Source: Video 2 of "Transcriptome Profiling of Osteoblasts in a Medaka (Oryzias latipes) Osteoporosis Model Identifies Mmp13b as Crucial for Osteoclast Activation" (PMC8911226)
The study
The authors use medaka (Oryzias latipes) larvae in which a heat shock switches on transgenic Rankl, a signal that induces ectopic osteoclasts (bone-resorbing cells). They compare mmp13b CRISPR knock-out mutants with wildtype siblings.

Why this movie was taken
It is the mutant half of a pair; Movie S1 shows wildtype siblings. A live, anaesthetised mmp13b-/- larva carrying rankl:HS:cfp and ctsk:mCherry was heat-shocked at 9 days post fertilization (2 h, 39°C). Confocal imaging of the vertebral column region began 48 h after heat shock, at 11 days. Red is ctsk:mCherry, marking cathepsin K-positive osteoclasts; bone itself is not labelled. Single panel. The printed clock (h:mm:ss) starts at 0:00:00 and ends at 13:23:17, over 115 frames, so about 7 min per frame if evenly spaced. Scale bar 50 µm.

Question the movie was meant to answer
What shapes and sizes do osteoclasts have in an mmp13b mutant after Rankl induction, and how do they move over time?

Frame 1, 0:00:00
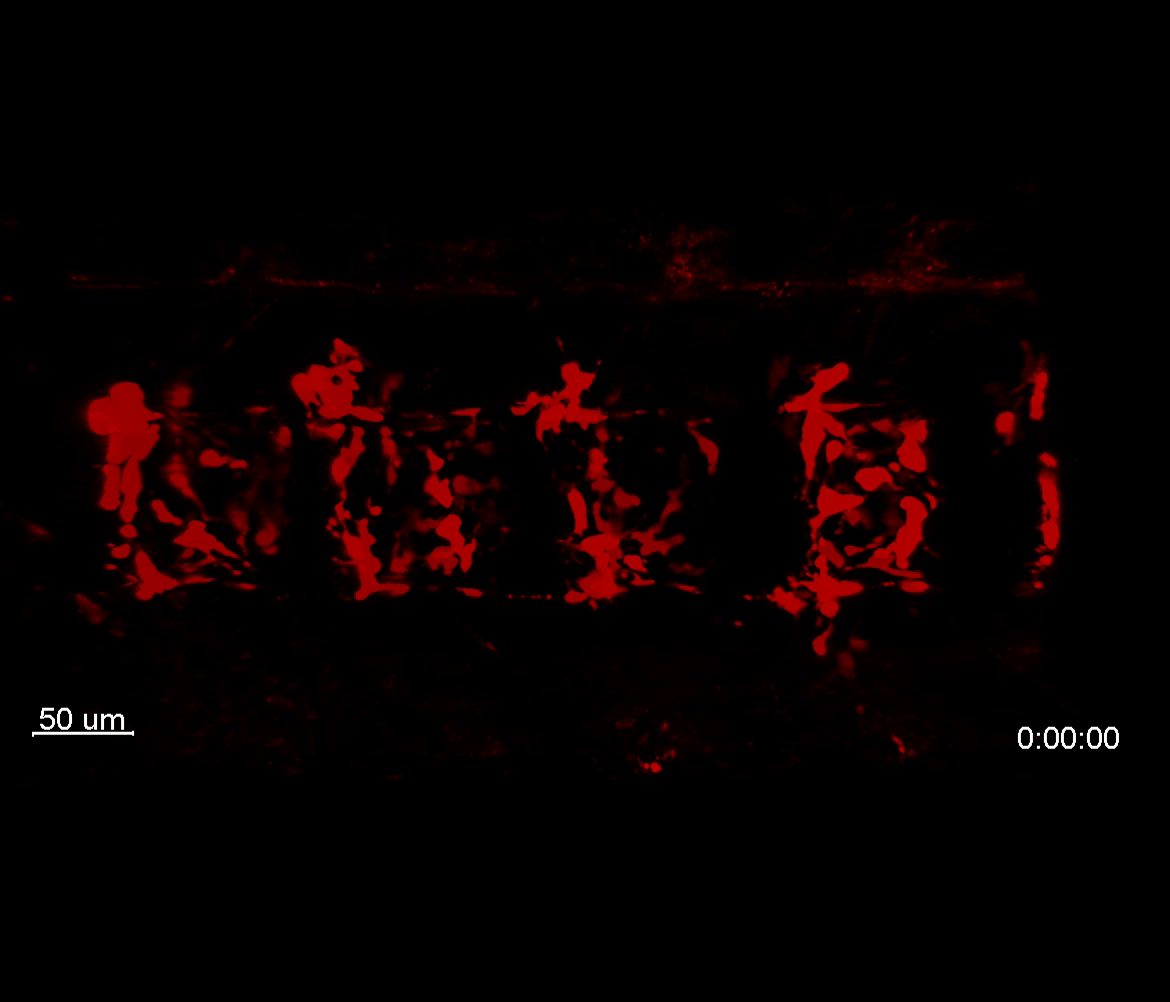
These are osteoclasts working on the vertebral column of a medaka larva. Each vertebral body forms as a mineralized ring around the notochord, with neural arches rising dorsally over the spinal cord and haemal arches below. Osteoclasts come from the macrophage lineage. Rankl binding to its receptor Rank drives their differentiation, and they then attach to bone, acidify it to dissolve mineral, and secrete cathepsin K to digest collagen. Mmp13b is a collagen-cleaving protease, so this mutant tests whether osteoclasts can form, shape themselves and move without it.

Two days after the Rankl pulse, the cells have already matured enough to express ctsk:mCherry, so their initial differentiation does not strictly need Mmp13b. They sit in repeating segmental groups separated by dark gaps, which fits earlier medaka work where recruited cells clustered at neural arches and vertebral bodies but not at intervertebral discs (PMC7657398). The largest masses lie dorsally, probably at neural arch bases, with others along the centra and their ventral margins. Shapes range from small, rounded cells to branched ones with long processes, and thin profiles along the ventral margins are probably flattened cells seen side-on. The last vertebra is cut by the edge of the imaged field, so its cells look thin for that reason. The big masses could be multinucleated cells or tight clusters; without nuclear or membrane labels I cannot tell. Unlabelled bone also leaves resorption itself unseen.

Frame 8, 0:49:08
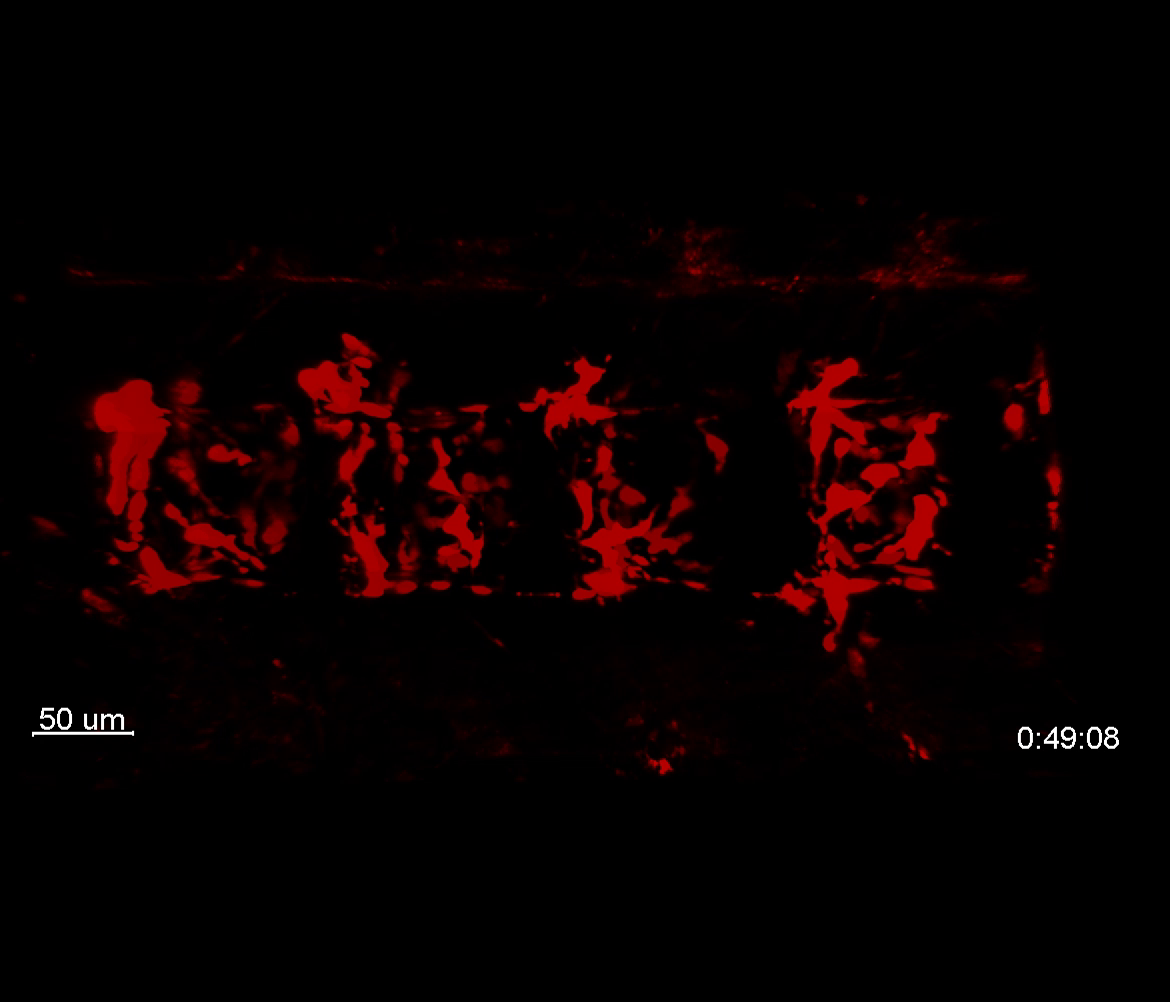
The osteoclasts are remodelling their outlines while staying on their own vertebrae, so over 49 minutes they mostly extend and retract processes rather than migrate. The whole column also shifts by about 5 µm, which is drift of the larva and not cell movement. In the most active segment, an oblique process from the dorsal mass lengthens down onto the centrum. The ventral cell draws its rounded lobe into a taper that reaches the teardrop-shaped cell below, and a thin bridge forms between two mid-centrum cells. The ventral group one segment over also becomes more branched.

Actin-driven protrusion and turnover of podosomes, the osteoclast's adhesions to bone, probably underlie these changes. The new contacts could precede fusion, but cytoplasmic overlap in projection would look the same. The last segment's cells appear to thin and bead only because the larva drifts past the edge of the imaged field, so they tell us nothing about retraction. Protrusive activity therefore persists without Mmp13b; the wildtype sibling in Movie S1 also reshapes its processes in place.

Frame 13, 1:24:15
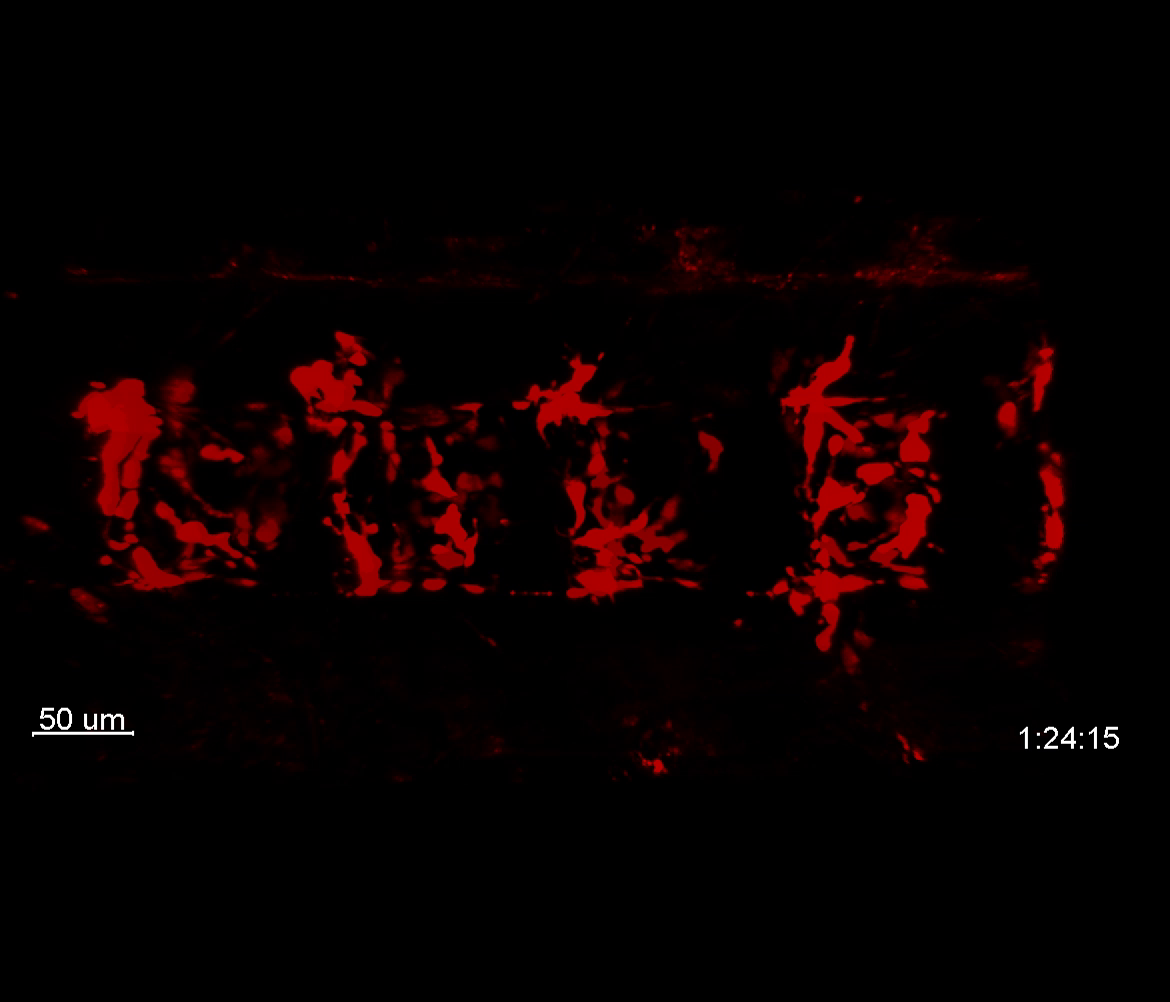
The osteoclasts keep reshaping in place, and this interval shows that their changes are both directed and reversible. The dorsal osteoclast mass in the most active segment draws its blunt lobe into a narrow finger, advancing dorsally by about 10 µm in 35 minutes with one brief pause, probably along the neural arch and driven by actin at the tip. The dorsal mass in the first segment likewise pushes a new process out of its rounded flank.

Below the active segment, the taper joining the ventral cell to the teardrop-shaped cell narrows to a neck, while the neighbouring cell splits into rounded lobes. That neck argues against stable fusion there so far, although lobes of one cell could look the same.

The last segment's profile thickens again as drift carries the larva back into the imaged field, so this is not a cell response. No osteoclast visibly crosses to another vertebra.

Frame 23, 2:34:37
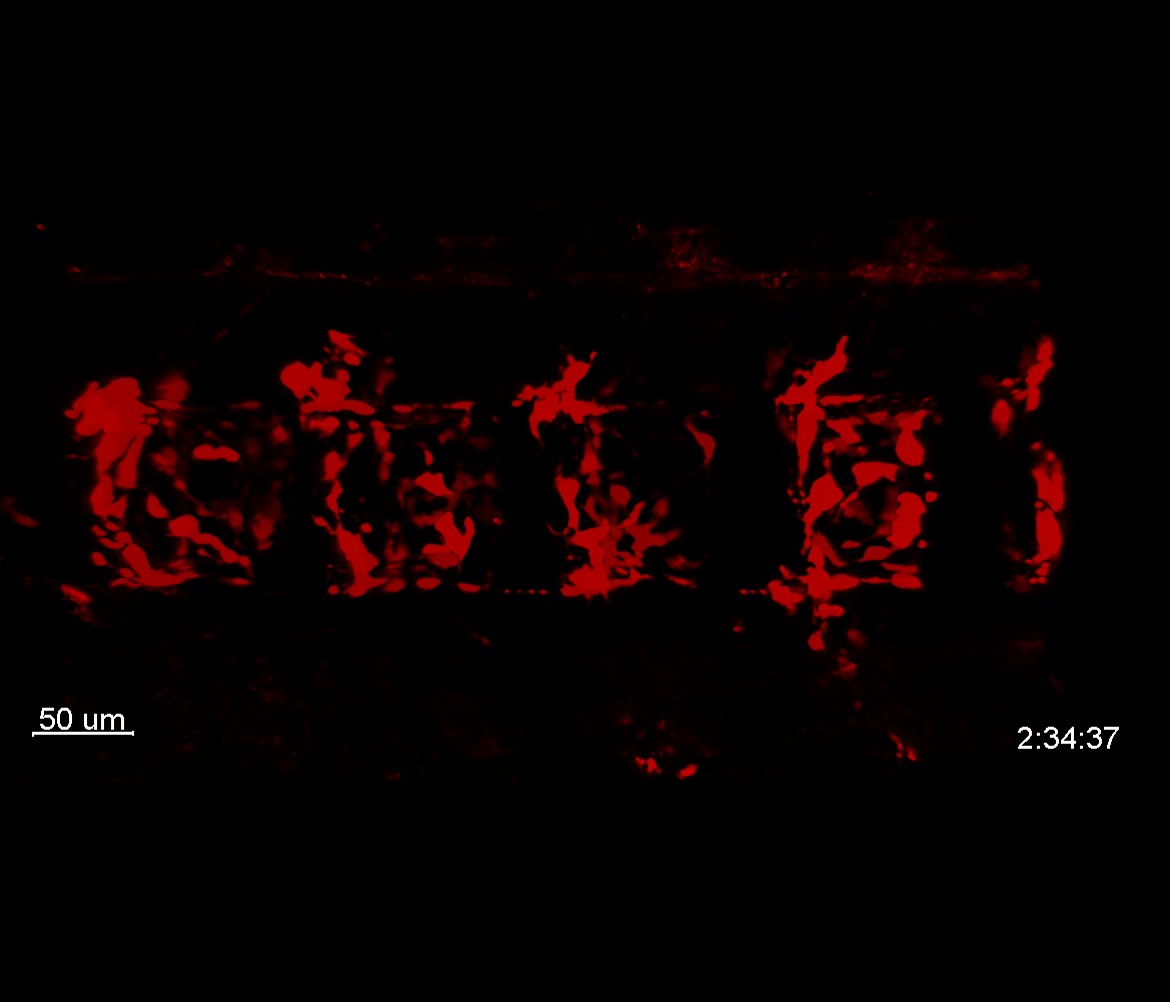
The osteoclasts are now dividing their effort between pulling in some arms and extending others, still without leaving their vertebrae. In the most active segment, the dorsal mass's oblique process thins near its base over about an hour and ends as a short, apparently separate piece on the centrum. The large cell on the opposite side of this centrum loses its trailing ventral arm in a similar way and becomes more compact. Local adhesion release and actomyosin contraction probably drive this, although a thread too thin to see may persist, or the cells may shed fragments.

Meanwhile, the upper mid-centrum cell stretches a slender process to its triangular neighbour and keeps this apparent contact for at least half an hour. Neither cell visibly empties into the other, so fusion remains unproven. Below the centrum, the two lobes pull apart, strengthening the case against stable fusion there. The dorsal finger has stopped advancing but has not retracted. Extension and withdrawal therefore both continue without Mmp13b.

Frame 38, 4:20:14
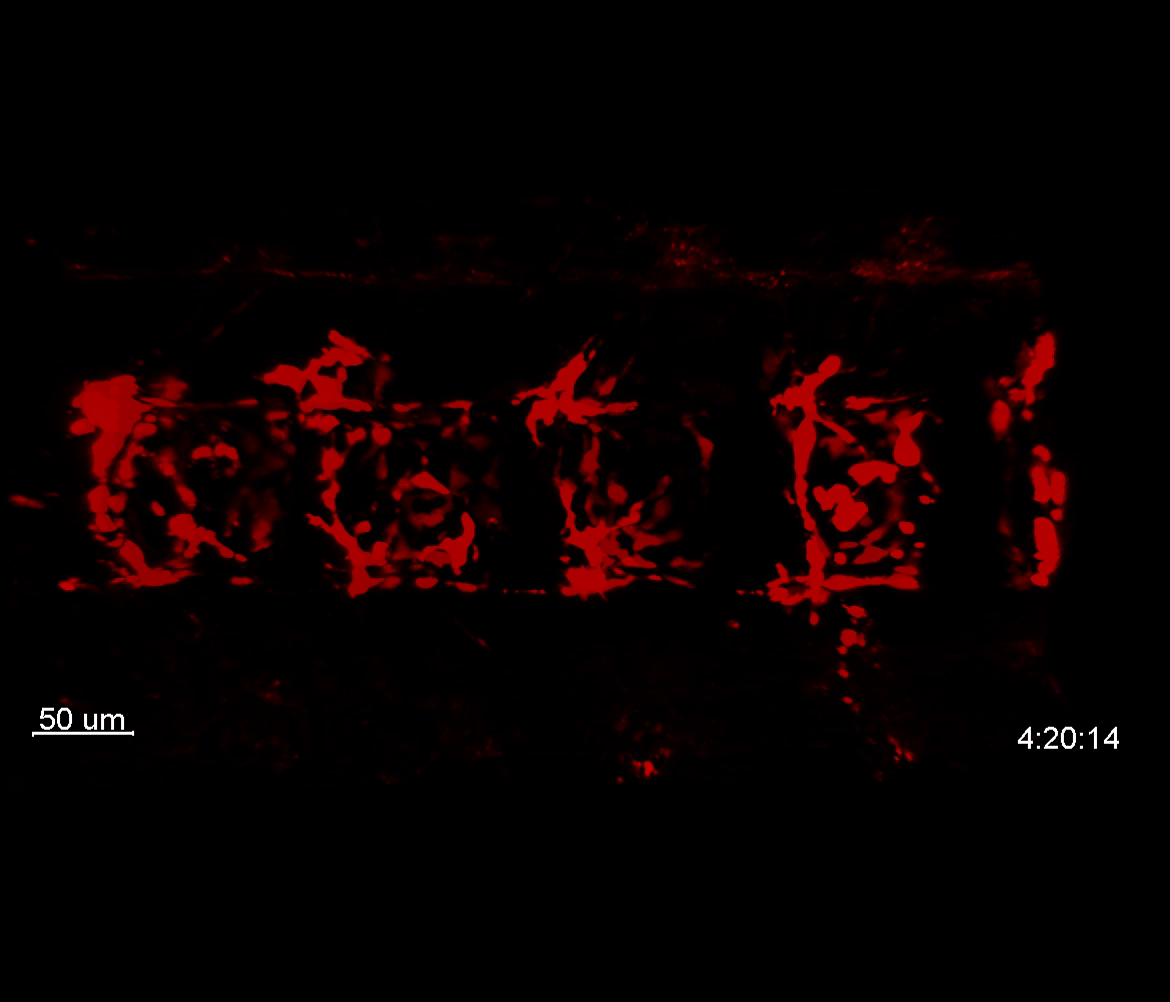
The osteoclasts in the most active segment now change more deeply, with one cell moving and another almost disappearing. The triangular cell at the centrum margin becomes lobed, pulls away from the margin and shifts about 10 µm onto the centrum, a short crawl within its own vertebra. Its earlier slender contact with the upper mid-centrum cell is lost, and although the two come close again they keep separate outlines, so that contact did not lead to lasting fusion. The oblique process that had looked detached is joined to the dorsal mass again, so that separation was either incomplete or reversed.

The large cell opposite shrinks over about an hour, then breaks down to scattered rounded pieces, mostly in the last 7 minutes. Apoptosis, fission into smaller cells (described for mouse osteoclasts, PMC7938889) or movement out of the imaged depth could explain this; neighbours that stay bright argue against simple drift or bleaching.

Along the margin, the dorsal mass and ventral group now appear joined by a thin strand. The dorsal finger has retracted by roughly its earlier advance, mostly within 14 minutes, so that extension was exploratory, not lasting.

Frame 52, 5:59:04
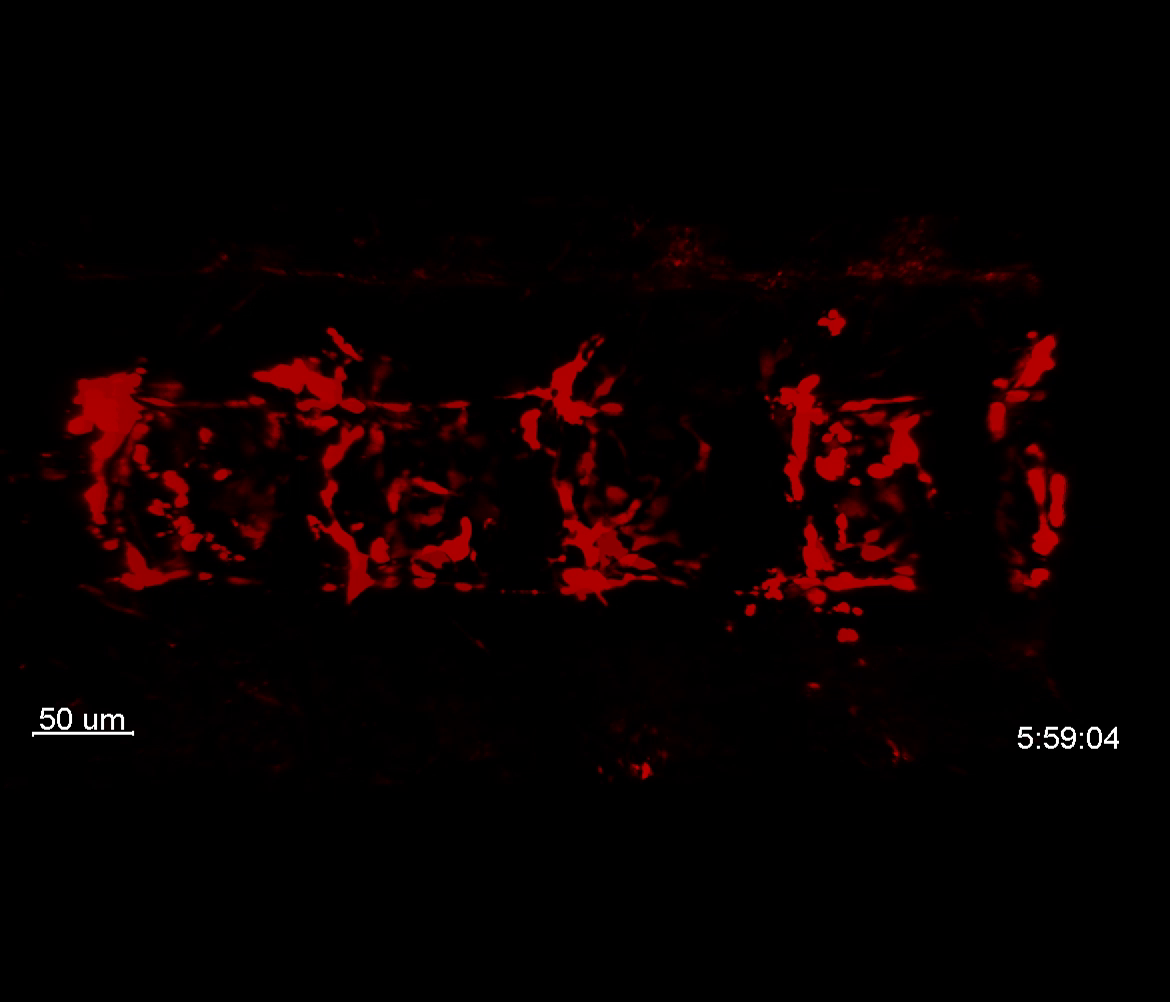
The osteoclasts now release a mobile body, the longest journey so far. In the most active segment, the tip of the dorsal mass pinches off within 14 minutes, travels about 37 µm dorsally in the next 45 minutes, then turns back roughly 20 µm and becomes lobed. It stays about 10 µm across, and the reversal argues against passive drift, so it is probably a crawling cell: a fission product or a separate cell that had overlapped the mass. A macrophage that had engulfed a dying osteoclast would also move this way, and such clearance occurs in this medaka model (PMC7657398). The body may be following what remains of the unlabelled neural arch, which Rankl-induced osteoclasts often resorb (PMC4770141).

The strand along the centrum margin thins and opens into a clear gap, so that connection was temporary. The upper mid-centrum cell joins the cell at the opposite margin by 4:27 and stays in contact. The lobed cell rounds up and appears to drop about 15 µm toward the ventral group by 5:17; a rounded body is back at mid-centrum at 5:24 and moves dorsally, but crowding makes its identity uncertain.

In the first segment, elongated mid-centrum cells give way to scattered round pieces. Fission, apoptosis or contraction below detection could produce these. Long-range motility persists without Mmp13b.

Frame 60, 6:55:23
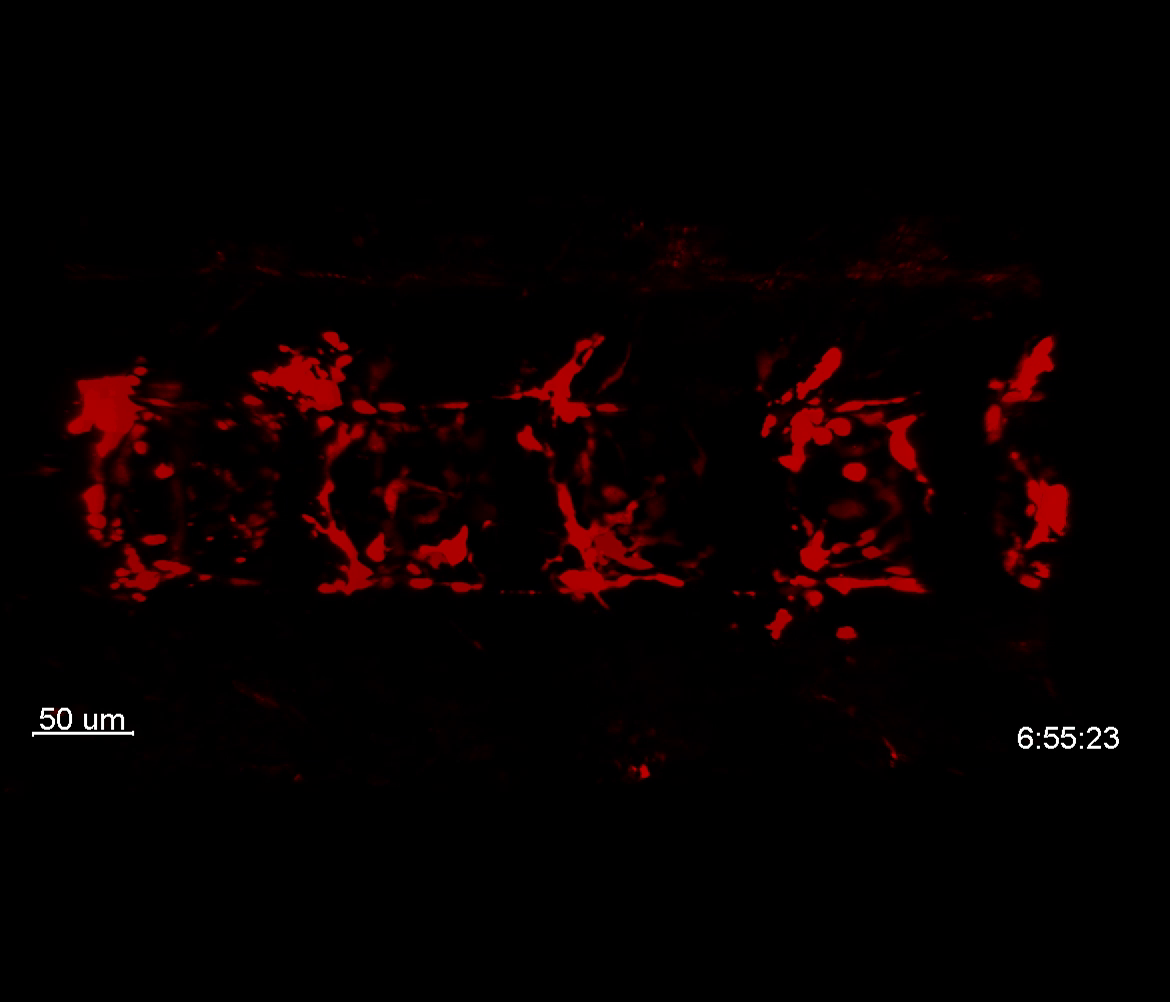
The osteoclasts now regroup as well as divide. In the most active segment, the released body keeps returning toward the dorsal mass while that mass extends a finger toward it. The two meet at about 6:34, become one smooth rod by 6:48, and the rod then parts from the mass. This could be fusion followed by fission, or two crawling cells overlapping; cytoplasmic mCherry cannot distinguish them. The mass's ventral arm shortens, while the cell across the centrum parts from the mid-centrum cell it had joined earlier, which persists as a rounded body. Two touching cells separating would explain that as well as a brief fusion and fission.

In the last segment, two parallel profiles close the gap between them within about 20 minutes, forming a compact mass. They were already joined ventrally, so one branched cell may simply have contracted. Beneath the active centrum, several small pieces gather into a lobed body, suggesting that not all scattered pieces are dying debris. In the first segment, though, the mid-centrum pieces mostly dwindle, leaving apoptosis or loss from the imaged depth plausible there.

